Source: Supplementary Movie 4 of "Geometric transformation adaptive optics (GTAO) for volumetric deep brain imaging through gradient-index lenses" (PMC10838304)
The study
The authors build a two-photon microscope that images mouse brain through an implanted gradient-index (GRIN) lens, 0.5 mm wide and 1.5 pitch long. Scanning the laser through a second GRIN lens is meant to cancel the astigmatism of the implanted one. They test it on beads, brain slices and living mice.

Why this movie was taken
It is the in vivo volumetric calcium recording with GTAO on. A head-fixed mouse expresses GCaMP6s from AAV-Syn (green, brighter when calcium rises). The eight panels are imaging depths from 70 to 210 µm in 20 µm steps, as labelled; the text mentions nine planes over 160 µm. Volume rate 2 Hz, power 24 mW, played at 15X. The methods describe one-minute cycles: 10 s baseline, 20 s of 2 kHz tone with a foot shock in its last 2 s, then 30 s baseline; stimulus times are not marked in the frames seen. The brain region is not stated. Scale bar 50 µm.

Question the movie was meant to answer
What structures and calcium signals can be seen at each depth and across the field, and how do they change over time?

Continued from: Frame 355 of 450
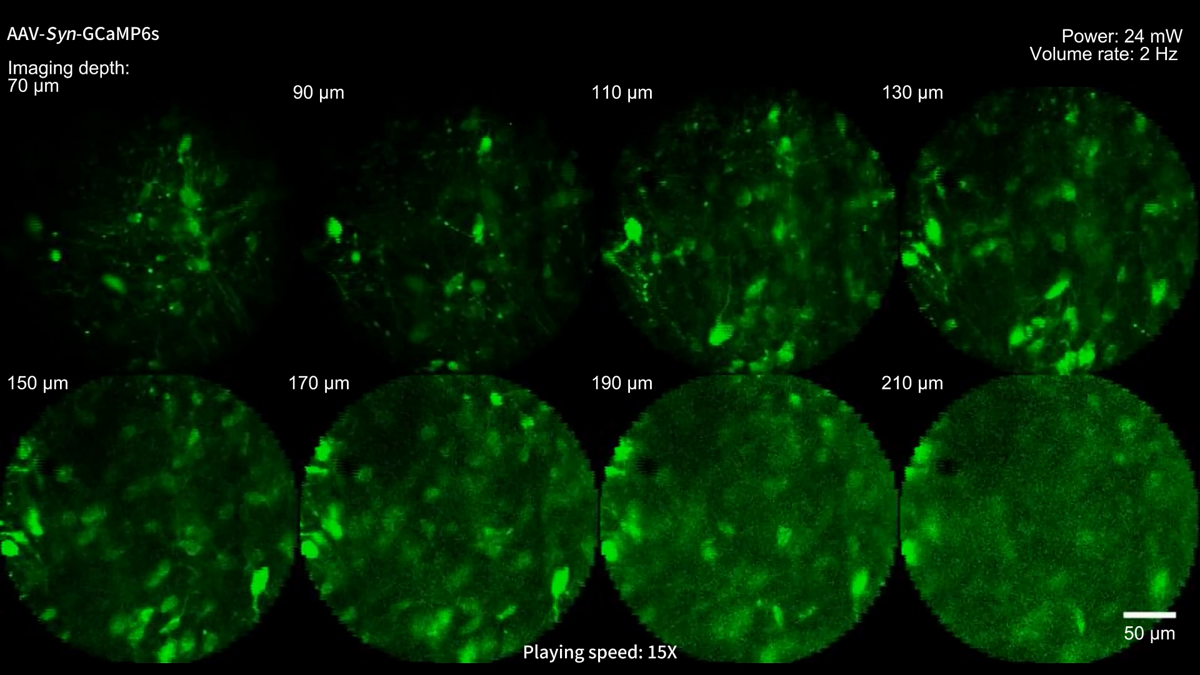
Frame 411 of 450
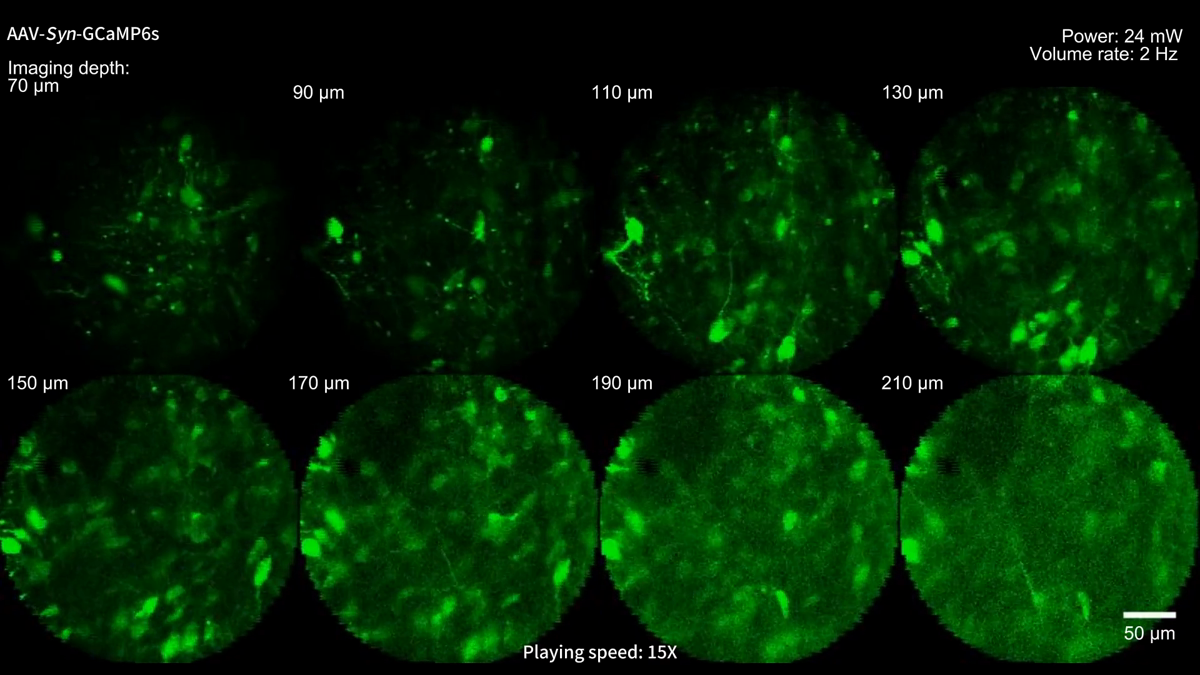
The neurons return to a quiet state, nearly as low as before the first broad rise, and then the animal probably moves again. The sixth rise ebbs over several seconds as shared firing stops: deep diffuse signal and fine neurites at 70 µm fade, the elongated cell at 130 µm dims over about 15 s and the edge cell at 150–190 µm more gradually. One cell breaks the quiet early: about 3 s in, the edge neuron at 150–190 µm lights up with its process within one volume and fades over a few seconds, so firing there does not need a population event.

From about 4 s before the current frame, diffuse signal climbs, the clustered somata at 130 µm and somata at 110 µm rebrighten, and the elongated cell recovers in part. In the same seconds the tissue slides sideways by roughly 10–20 µm at 150–210 µm and a few micrometres or less at 70 µm. A straight neurite appears at 210 µm, with neurites newly crossing 170 µm and the edges of 70 and 90 µm, so movement changes which structures are cut while calcium rises.

This movement begins about 45 s after the one near frame 312. Together with those at frames 40, 131 and 226 it makes a regular series of five, as a repeated startling stimulus could produce, though none is marked.

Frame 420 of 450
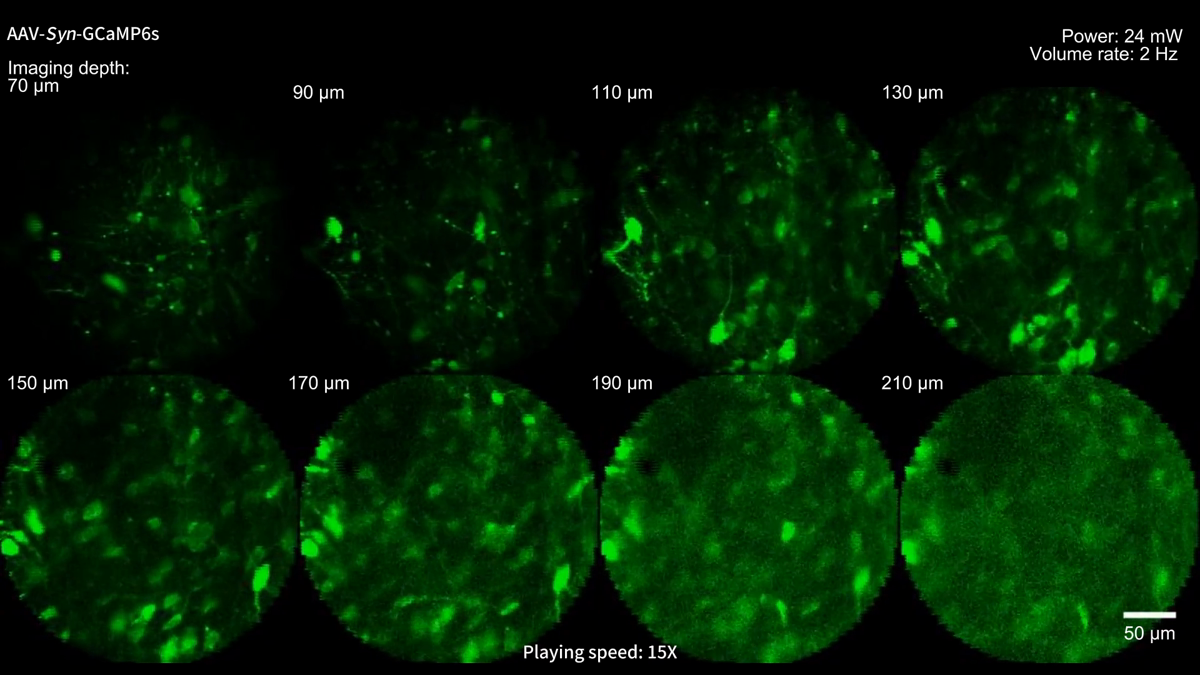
The tissue slides most of the way back within about 1 s while a strong calcium rise passes through the neuropil. Cells at 150–190 µm return from about 12 µm off to about 5 µm and then creep toward rest; the straight neurite at 210 µm is nearly lost and the neurite crossing 170 µm is gone by the current frame. Diffuse signal jumps in the first volume, falls within 2 s, rebounds midway and ebbs again, which suggests brief repeated firing alongside a movement that is ending. The deep peak comes after the largest displacement, as it did in the movements near frames 137 and 230.

Somata do not follow one course. The clustered cells at 130 µm stay bright and the elongated cell brightens fully. The edge neuron with a process at 150–170 µm lights up within two volumes about 2.5 s in and jumps again near 3 s, so it is probably bursting. A soma seen from 70 to 130 µm instead decays smoothly at those depths, as one cell falling quiet would.

This return ends the fifth movement of the series. A startle that combines movement and arousal-linked firing fits, although without stimulus marks it remains unproven.

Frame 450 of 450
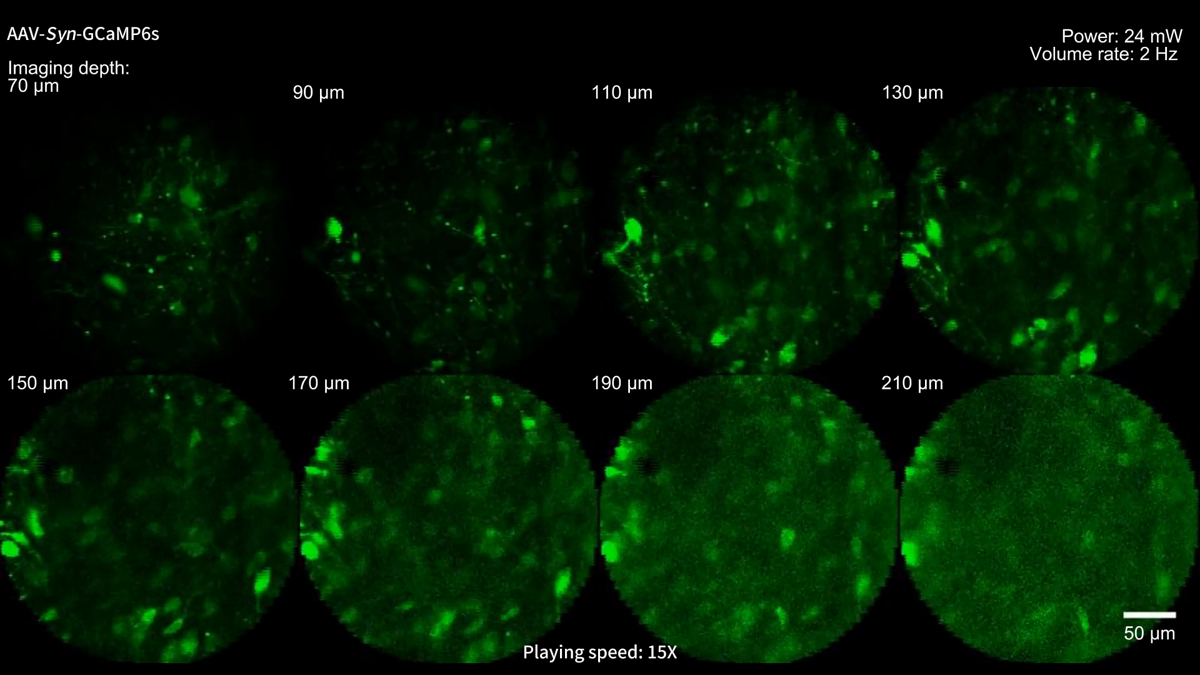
The neurons pass through one more small shared calcium rise and then settle toward a quiet state, most likely because shared firing stops and calcium is cleared. Diffuse signal at 150–210 µm dips at first, climbs modestly about 5 s in, along with fine neurites at 70 µm, then falls over the next 5 s and stays low. The tissue creeps through its resting position and steps sideways by a few micrometres near that small rise, so displacement may contribute to it.

Individual cells quieten more slowly. The soma at 110 µm dims and loses its long neurite, the clustered somata at 130 µm fade unevenly, and the edge neuron at 150–170 µm, bright again about 1 s in, decays over several seconds and loses its process. The soma at 70–130 µm that had gone dark jumps in steps between about 3.5 and 6.5 s in and then decays, with a smaller jump near the end, which fits one cell firing intermittently.

In this closing quiet phase the mean signal at every depth is close to that of the first seconds, which argues against substantial bleaching. The bright 110 µm neuron persists too, but its saturation makes it a weak test. This last rise, without marked stimuli, could be spontaneous or follow the movement.

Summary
Neurons fire, calcium enters and GCaMP6s brightens; pumps and exchangers then clear the calcium. Times assume one frame per 0.5 s volume. A first shared rise came at about 7.5 s, then modest activity faded until the field was quietest near 42–48 s. Broad rises, mixing somata and neuropil, began near 66, 84, 103.5, 145, 163 and 176 s, with another at 201–208 s. The first of these was the largest; the third lasted about 16 s, whereas those at 84 and 145 s faded within about 3 s. Single cells followed their own schedules: one soma at 70–90 µm jumped roughly every 4–5 s on average, and an edge neuron at 150–190 µm lit up with its process at about 94, 144, 163, 180 and 208 s.

The tissue also moved, mostly sideways, in five episodes starting near 20, 65, 112, 155 and 201 s. Displacement grew with depth, from a few micrometres or less at 70 µm to roughly 10–25 µm at 170–210 µm. A thin neurite that recurs at 170 µm suggests a smaller axial part. The dark spot did not follow the tissue, so it is probably an obstruction in the optics. Signal returned near its starting level by the end, arguing against much bleaching.

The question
The movie answers this partly. Structure by depth is fairly clear: somata, thin neurites and beaded processes at 70–130 µm (frames 1, 208, 327), many somata out to the edge at 130–170 µm, and mostly diffuse signal with fewer distinct cells at 190–210 µm. Calcium signals are most secure where the tissue holds still: shared rises at frames 16, 169, 208, 291, 327 and 352–353, and single-cell bursts at frames 188, 289 and 361. They are least secure inside the movements (frames 40–58, 131–141, 226–239, 311–322, 402–415), although cells followed to their new positions still brighten. Blur between planes and saturation of the brightest cells also limit single-cell traces. Tone or shock responses cannot be identified without stimulus marks. With no comparison without GTAO, this movie cannot show how much the correction helped.

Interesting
First, the five movements are regular, 43–48 s apart by the labelled rate, and calcium rose during or just after each. A startle to each shock could combine movement with arousal-linked firing. The planned cycle is 60 s, which does not fit 2 Hz; if the 450 volumes instead covered five one-minute cycles, the movements would begin about 26–30 s into each, close to the shock. Confidence is high for the regular movement, low to moderate for the shock. Frame times, stimulus logs and body video would settle it.

Second, movement increased with depth, while a bright neuron at the edge of 110 µm moved less than about 2 µm when its plane moved up to 10 µm. Tissue near the lens may adhere to the implant while the brain shears beneath it. Confidence is high for the gradient, low for the cause. A calcium-insensitive red marker and faster volumes would test it and allow motion correction at each depth.

Third, several broad rises came with no movement, and thin neurites often faded before somata. Spontaneous shared drive could explain the rises; high surface-to-volume ratio may speed clearance in neurites, or somata may fire longer. Confidence is high for motion-free rises, low to moderate for the neurite difference, because saturation biases it. Shock-free sessions, unsaturated traces and soma-targeted GCaMP would help.

